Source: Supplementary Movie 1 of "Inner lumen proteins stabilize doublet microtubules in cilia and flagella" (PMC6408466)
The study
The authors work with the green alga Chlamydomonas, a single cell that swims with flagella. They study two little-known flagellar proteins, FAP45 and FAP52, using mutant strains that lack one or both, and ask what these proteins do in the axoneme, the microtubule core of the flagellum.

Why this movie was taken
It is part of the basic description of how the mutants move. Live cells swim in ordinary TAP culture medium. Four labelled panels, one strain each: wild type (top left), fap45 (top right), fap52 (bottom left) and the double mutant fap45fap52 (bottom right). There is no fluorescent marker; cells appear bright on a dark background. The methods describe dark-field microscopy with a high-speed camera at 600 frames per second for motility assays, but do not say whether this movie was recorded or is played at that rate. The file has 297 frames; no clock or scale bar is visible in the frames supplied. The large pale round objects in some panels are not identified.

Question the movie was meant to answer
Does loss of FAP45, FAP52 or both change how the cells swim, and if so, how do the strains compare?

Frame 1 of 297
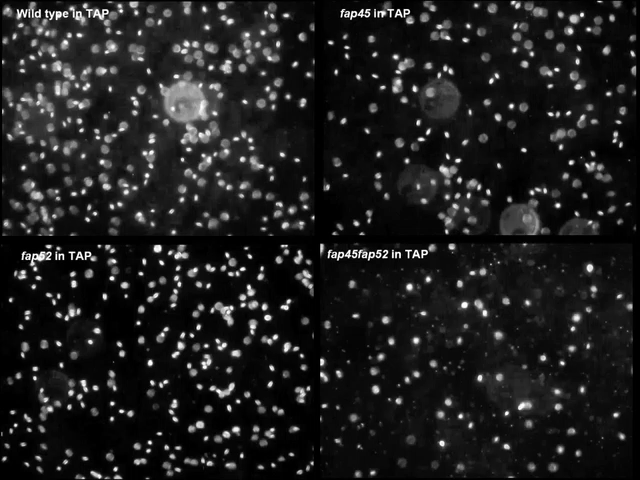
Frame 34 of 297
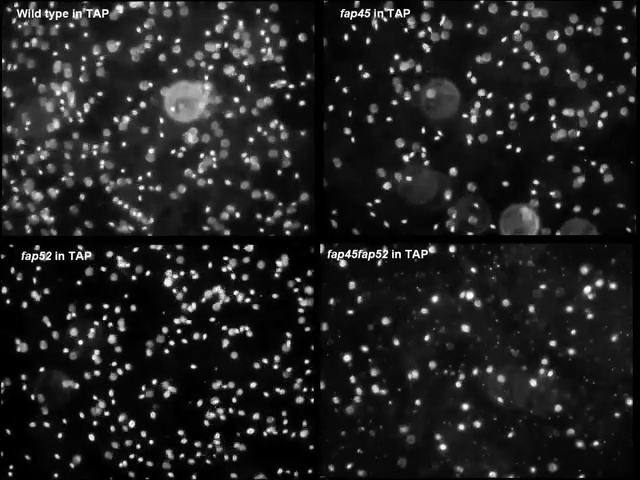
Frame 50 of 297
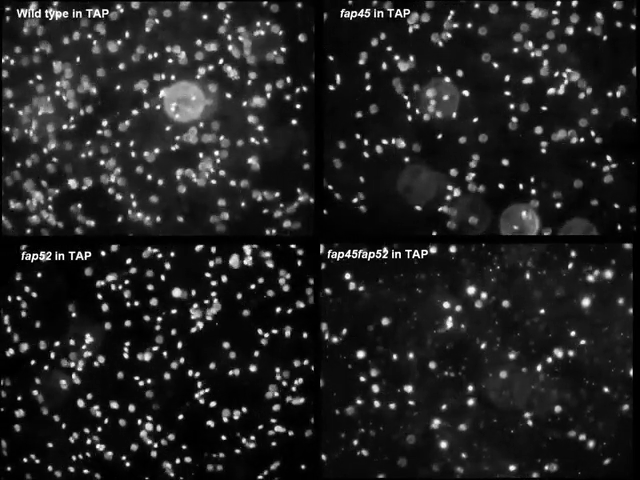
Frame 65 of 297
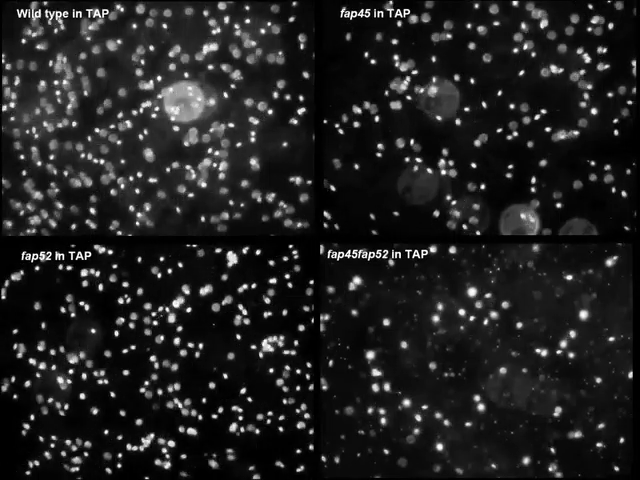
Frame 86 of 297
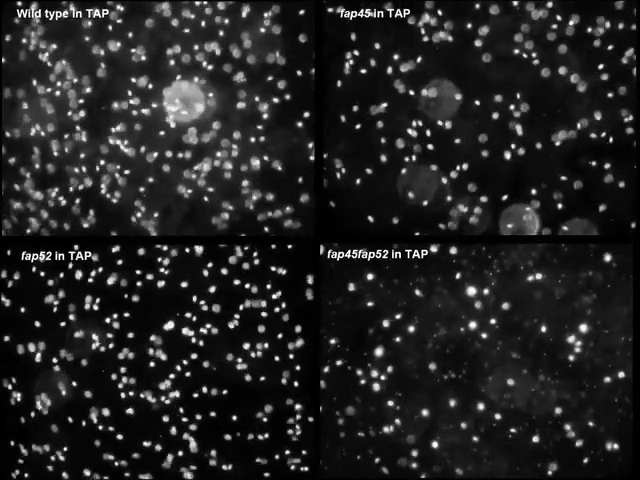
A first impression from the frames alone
Speed loss appears only when FAP45 and FAP52 are both missing. Seen: in every interval measured for the notes, the typical double-mutant swimmer covers about 0.23 to 0.26 body lengths per frame, against about 0.33 in wild type and about 0.4 in each single mutant. Known: both proteins lie inside the B-tubule, away from the dyneins. Inference: two lumenal proteins act in partly redundant ways on thrust, and the combined effect is larger than the sum of the single effects, because the single mutants show no loss. The deficit appears in plain medium and neither worsens nor recovers. This is probably the movie's main result, so it is important but not unexpected. One field per strain, and equal frame rate and scale are assumed.

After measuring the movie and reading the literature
Algae lacking two flagellar proteins swim slower
In one filmed field per strain, algae missing both FAP45 and FAP52 swim about 30% slower than normal cells (176 of 222 tracked swims were below the normal median), while algae missing one are not slower; this is the result the paper already reports, although its own calibrated data show mild slowing when FAP45 alone is missing.

What this movie cannot test should come first: it has one field per strain, no clock, no scale, no beat frequency and no rescue of the double mutant. Within that limit, Chlamydomonas cells lacking both FAP45 and FAP52 are plainly slower. Median swimmer speed was 2.01 px/frame in wild type, 2.40 in fap45, 2.33 in fap52 and 1.42 in the double. The double lay below wild type in 10 of 10 time blocks and each single mutant in 0 of 10; 176 of 222 double-mutant track segments were below the wild-type median and 46 were not. The populations therefore overlap. Restricting to straight or long tracks shrinks the deficit from 29% to about 18-22%, whereas the swimmer cut-off leaves out slow drifters in the double and so understates it.

The measurement itself holds up. Simulated cells of known speed in equally crowded fields were read correctly, skipping frames scaled readings as expected, and a tracking-free correlation gave the same ranking. At matched neighbour counts the gap remains.

A different frame rate in the double panel was the main threat. Double-mutant cells wind along their paths as often per frame as fap45 cells while advancing 41% more slowly, which argues against it. But wild-type tracks artificially slowed 1.41-fold look like the double, so the movie alone does not decide. The paper's calibrated plot does: in Fig. 1g the double has both lower beat frequency and lower speed. The deficit also appears in ficoll, where 109 of 264 wild-type tracks moved against 4 of 88.

The first reader's explanation, that the two proteins cover for each other, is the paper's own 'synergistic' and 'fail-safe' account. It is only partly supported. Fig. 1e and its caption give fap45 alone a slight slowing. The movie instead shows both single mutants faster than wild type; I first suspected crowding in the wild-type field, but wild-type speed does not change with local density, so that difference is unexplained and, against calibrated data, not to be taken as biology. As for mechanism, broken B-tubules occur in 33.8% of doublets in the double, but dynein b is reduced in both singles. Weak B-tubules are the favoured cause, not a shown one.

Later mouse studies cite this double-mutant result and find that losing one of the matching genes already harms sperm, so the buffering is not general. The observation is confirmed for these fields, is the published headline of this very movie, and leaves nothing new.

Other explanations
1) Different frame rate or magnification of the double panel, about 4%. Against: cell FWHM is slightly larger, not smaller (6.0 vs 5.25 px), and helix frequency 0.055/frame equals fap45's 0.053 at 41% lower speed. Not excluded against WT: WT tracks slowed 1.41x give roll 0.054 and speed 1.39, just like the double. A true beat-frequency drop would look the same; Fig. 1g decides.
2) Tracking or crowding bias, about 1%: simulations, frame skipping and density bins (double 1.50 and 1.42 vs WT 2.03 and 2.01 at equal neighbour counts) are against it.
3) Dropped frames or compression jumps, about 1%: step size at the 30-frame seam is normal in WT, fap45 and fap52; in the double it is mildly raised (0.79 vs 0.62), which would raise, not lower, its speed.
4) Culture age or health of the double, about 10-15% as contributor: one field; moving share of bright track-frames 0.68 vs 0.78, 0.80, 0.92.
5) Reduced dynein b as main cause, about 20%: but it is low in both singles, which are not slow here.
6) Single mutants truly faster than WT, about 5%: in this field 0 of 10 blocks fall below WT, and crowding does not explain it, yet Fig. 1e-f contradicts it; the cause of the slow WT field is unknown.

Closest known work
Nearest: PMC6408466 (source, opened, passages read): the identical claim with calibrated speed and beat frequency; nothing is left as new. PMC10319328 (opened, passages read): cites it for the double's lower beat; in mice loss of Cfap52 alone lowers sperm motility and CFAP45 level. PMC7606486 (opened, passages read): CFAP45 loss alone gives asthenospermia, attributed to adenine nucleotide handling; no algal double mutant in passages read. PMC6994238 (opened, passages read): structure with FAP45-FAP52 contact; no swimming speeds in passages read. PMC7617974 (opened, passages read): Chlamydomonas rolls at 1-2 Hz, used only for the clock. PMC10460401 (search opening only): FAP106 needed for trypanosome motility.

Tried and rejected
Crowding as the reason for slow WT: tested and rejected. Roll frequency as internal clock: separates the double from fap45, cannot separate it from time-stretched WT. Seam jumps every 30 frames: no jump in three panels, mild in the double. At an assumed 30 frames/s roll would be 1.6-1.9 Hz, inside the published 1-2 Hz, which suggests near real-time playback; the rate was not read from the file. Confluent Movie 3: about 12% of double track-frames moving, no control. Large round objects not pursued.

